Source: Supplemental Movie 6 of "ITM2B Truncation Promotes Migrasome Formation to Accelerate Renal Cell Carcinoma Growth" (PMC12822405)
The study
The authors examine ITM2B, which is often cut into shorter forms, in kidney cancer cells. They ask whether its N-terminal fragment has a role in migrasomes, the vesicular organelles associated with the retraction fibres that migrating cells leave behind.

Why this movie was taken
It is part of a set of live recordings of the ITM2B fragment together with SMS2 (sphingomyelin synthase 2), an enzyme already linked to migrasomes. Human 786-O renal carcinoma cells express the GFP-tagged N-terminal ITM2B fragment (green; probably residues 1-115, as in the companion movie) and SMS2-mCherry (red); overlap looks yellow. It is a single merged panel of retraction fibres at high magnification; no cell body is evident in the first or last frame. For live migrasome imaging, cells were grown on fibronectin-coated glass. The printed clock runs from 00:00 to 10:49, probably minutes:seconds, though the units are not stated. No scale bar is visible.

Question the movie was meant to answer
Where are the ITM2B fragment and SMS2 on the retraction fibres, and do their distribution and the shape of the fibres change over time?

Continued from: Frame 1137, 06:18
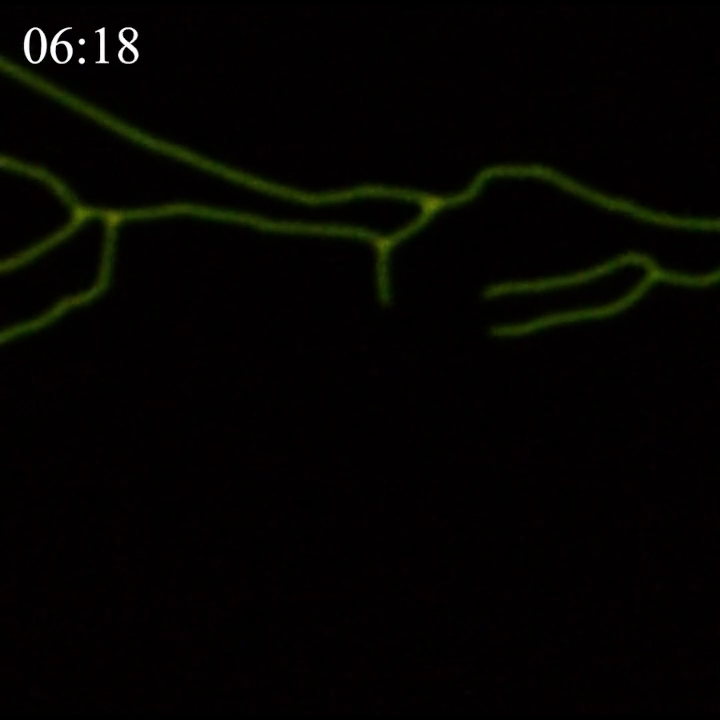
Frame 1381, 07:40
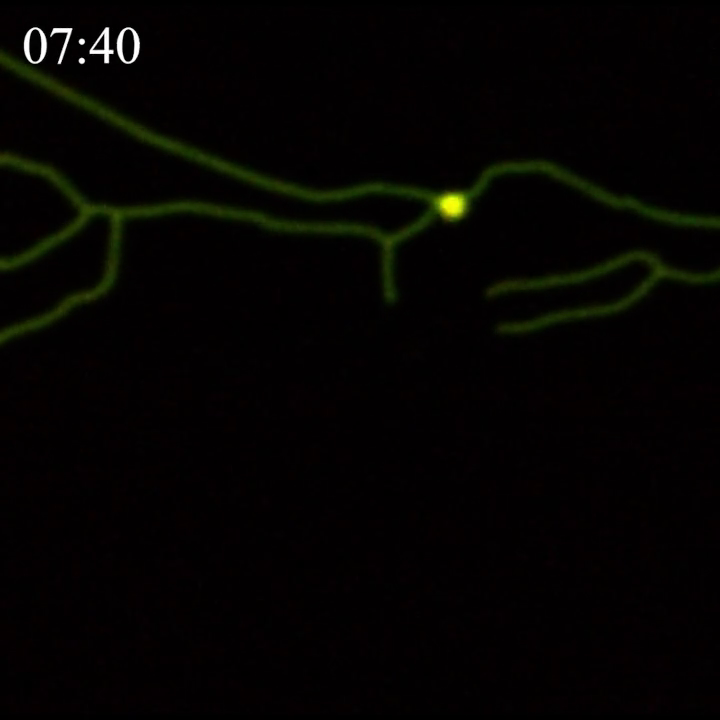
The retraction fibre network passes through a sudden slackening and then carries its first rounded, migrasome-like body. A large pool builds at the upper close-up junction and the left-hand pair from about 06:20, is broad by 06:37 and holds for some 20 seconds, longer than any before. All three sites then empty within about a second, between 06:57 and 06:58. Immediately afterwards several connected fibres go slack: the left-hand descending branch buckles sideways from 06:59 to 07:22, straightening only briefly near 07:15; the far part of the long upper fibre bows; and the middle fibre bends briefly at 07:02–07:04. The separate fork does not move, so this is probably a loss of tension within one network.

The upper junction alone erupts into a broad, dim swelling at 07:17–07:20, while the branch is still buckled, and the branch is taut again by 07:23. Tension that falls and returns could trigger this; in artificial membrane tubes, a rapid tension rise produces swellings (PMC9950420). The swelling widens to 07:38, then within about a second shrinks by roughly 30% in diameter and becomes much brighter. Its total signal hardly changes, so the same membrane probably compacts into a sphere, and a ready-made vesicle arriving is unlikely. The ITM2B fragment and SMS2 rise together throughout. The free branches keep their lengths, but slack taken up from the fibres could supply membrane.

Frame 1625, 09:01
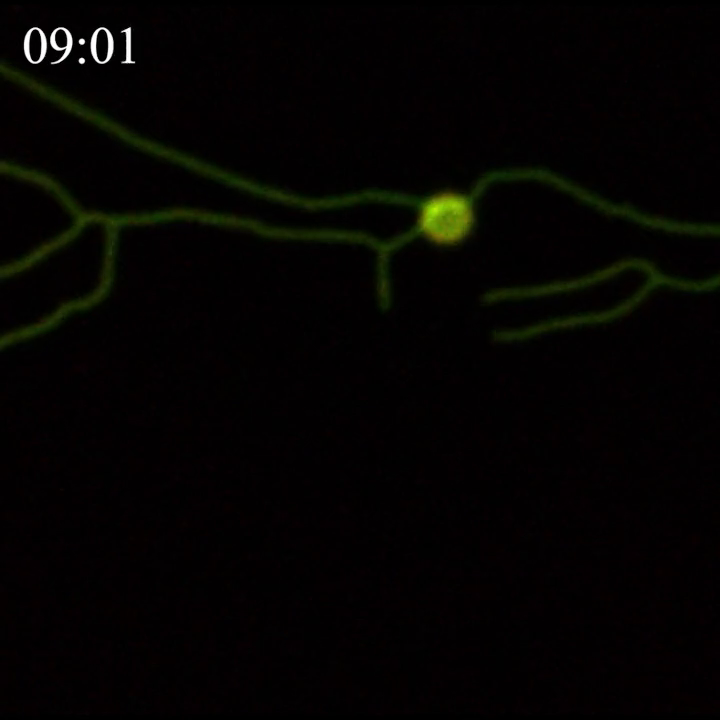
The rounded body at the upper close-up junction keeps growing in place and now looks like a genuine migrasome rather than another passing pool. It widens quickly from 07:40 to 07:53, then more slowly, becoming about three-quarters wider by 09:01. It never drains, and its fibres stay attached. The total signal of both proteins in it about doubles by 08:45 even though its peak brightness falls, so it imports more of both while spreading them over a larger surface.

From about 07:50 the centre dims relative to the rim, first and most clearly for SMS2, as expected for a fluid-filled sphere with SMS2 in its membrane. The fragment lines the wall too, but is brighter across the upper wall and fills the interior relatively more. The two signals register closely on the fibres, so channel offset does not explain this; out-of-focus membrane or a tilt could.

SMS2 is meanwhile drained preferentially from the neighbouring tubes: relative to the fragment, it falls by about a quarter in fibres next to the body, but by less than a tenth at the far left or in the separate fork. The body is therefore probably fed through its attached tubes and retains SMS2 more strongly. Both labels also dim everywhere, probably by bleaching or display. The free branches keep their lengths and the left-hand junctions stay slim, so growth is site-specific.

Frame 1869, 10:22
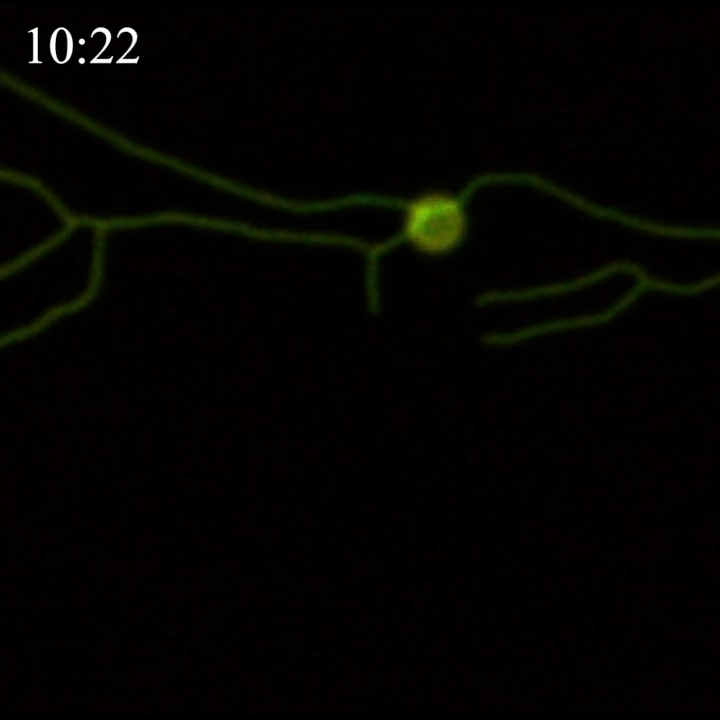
The migrasome keeps swelling but is nearing a plateau: it widens by only about a tenth over this interval, mostly by 09:56, and its three fibres stay attached. Its total signal hardly rises any more, so growth is probably slowing as the supply of membrane and fluid through those tubes declines, or as rising membrane tension resists further expansion. Holding its shape for minutes, unlike the earlier pools that drained within seconds, suggests that its membrane is now stabilised.

The interior stays dimmer than the rim, which supports a hollow sphere carrying both proteins in its membrane. The ITM2B fragment remains brightest along the upper shoulder, between the fibre attachments. SMS2 is brighter there too, but less so, which leaves the lower wall about a tenth richer in SMS2 relative to the fragment. This could reflect separate membrane domains or freshly delivered fragment near the fibres. The two signals register closely on the fibres, so channel offset is not the cause, but a tilted focal plane or underlying fibre membrane could brighten the upper side.

The free branches keep their lengths and the left-hand junctions stay slim, so visible retraction still does not feed this growth. The SMS2 signal in the adjoining fibres stays low relative to the fragment, so they do not refill.

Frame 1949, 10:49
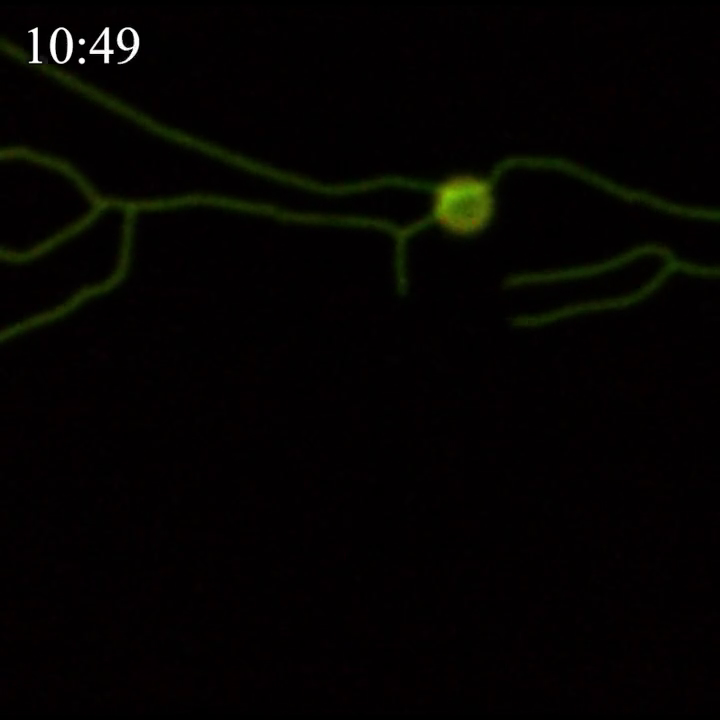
The migrasome has reached its plateau. Its diameter does not measurably change between 10:22 and 10:49, and all three fibres stay attached, so membrane supply and resistance to further expansion are probably now in balance. Earlier pools at this junction drained within seconds to tens of seconds, whereas this body has lasted more than three minutes, so something probably stabilises it. Sphingomyelin-rich domains made by SMS2 are one candidate, and recruited tetraspanin, which stabilises such swellings in other cells (PMC9950420), is another; the movie tests neither.

The ITM2B fragment stays brightest as a band across the upper wall between the two upper fibre attachments, while the lower wall remains slightly SMS2-rich by comparison. This pattern persists while the network drifts, so it is not flicker, and the close registration of the two signals on the fibres argues against channel offset, but a tilted focal plane could still produce it. Finer speckling changes from frame to frame and shows no protein movement.

The free branches keep their lengths and the left-hand junctions stay slim. The recording therefore ends with one stable migrasome carrying both proteins, on fibres that also carry both; it shows co-enrichment, not which protein drives the swelling.

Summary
Retraction fibres are membrane tubes left by migrating 786-O cells and held to fibronectin, probably by integrins. In this network, the ITM2B fragment lines every fibre, with weaker SMS2 signal along the same tubes and enrichment of both at branch points. Free branches shorten in steps, first at 00:21–00:24 and again around 01:05–01:28, 03:01–03:05, 04:16–04:30 and 05:10–06:02, probably as weak attachments let go; the connected fibres hold. Branch points, chiefly the upper close-up junction and the left-hand descending one, fill with both proteins and slim again many times, at irregular intervals (broadly near 01:28, 01:41, 02:29, 03:30 and 06:37–06:57, more weakly in between). These look like reversible membrane pools. The last one empties within about a second at 06:57–06:58, and several connected fibres then go slack until 07:22. During this, at 07:17–07:20, a swelling erupts at the upper junction alone. It compacts abruptly into a bright body by 07:40, becomes about three-quarters wider by 09:01, develops a dimmer centre and plateaus by 10:22–10:49. This is probably a migrasome, a hollow sphere with both proteins in its membrane and its fibres still attached.

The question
The movie answers the location and shape questions fairly clearly, but only for one network and one migrasome. The ITM2B fragment and SMS2 share the fibres and branch points from 00:00, and both become concentrated in the round body from 07:20 to 10:49. Their distribution therefore changes from nearly even to strongly focal. As the body grows, SMS2 falls relative to the fragment in the adjoining fibres. In the body wall the fragment is brightest between the upper fibre attachments, and the lower wall is slightly SMS2-rich. The fibres also change: spurs and free branches retract (00:00 against 01:09, 03:08 and 06:18), connected fibres buckle and straighten (06:59–07:22), and one junction swells into a sphere (06:18 against 10:49). The movie does not show whether either protein drives the swelling, which arrives first, or whether they interact, and excess membrane alone would raise both signals.

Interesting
1. Junctions fill and empty many times before one swelling lasts, and distant junctions do so together. Migrasome formation may involve failed attempts, set by shared tension or pressure, until something stabilises the membrane; swellings that shrink back, and stabilisation by TSPAN4, are known in other cells (PMC9950420). Confidence is moderate: the fibres do not blur or dim with the pools, but small local focus changes remain possible. Fast z-stacks with an inert membrane dye, with and without SMS2 inhibition, would test this.

2. While the migrasome grows, SMS2 drops by about a quarter relative to the fragment in the fibres beside it, but little at the far left or in the separate fork. The body may draw in and retain SMS2 more strongly than the fragment. Confidence is moderate to low, since this is one merged, display-scaled recording. Swapped tags, raw two-channel imaging and photoconversion of SMS2 in one fibre would help.

3. The lasting swelling appears just after the pools collapse and several fibres go slack, and the buckled branch is taut again within seconds. A fall and return of tension may trigger it, and slack membrane may feed it. Confidence is high for the order of events, low for cause. Laser-cutting fibres, controlled stretch and wider-field imaging would test it.

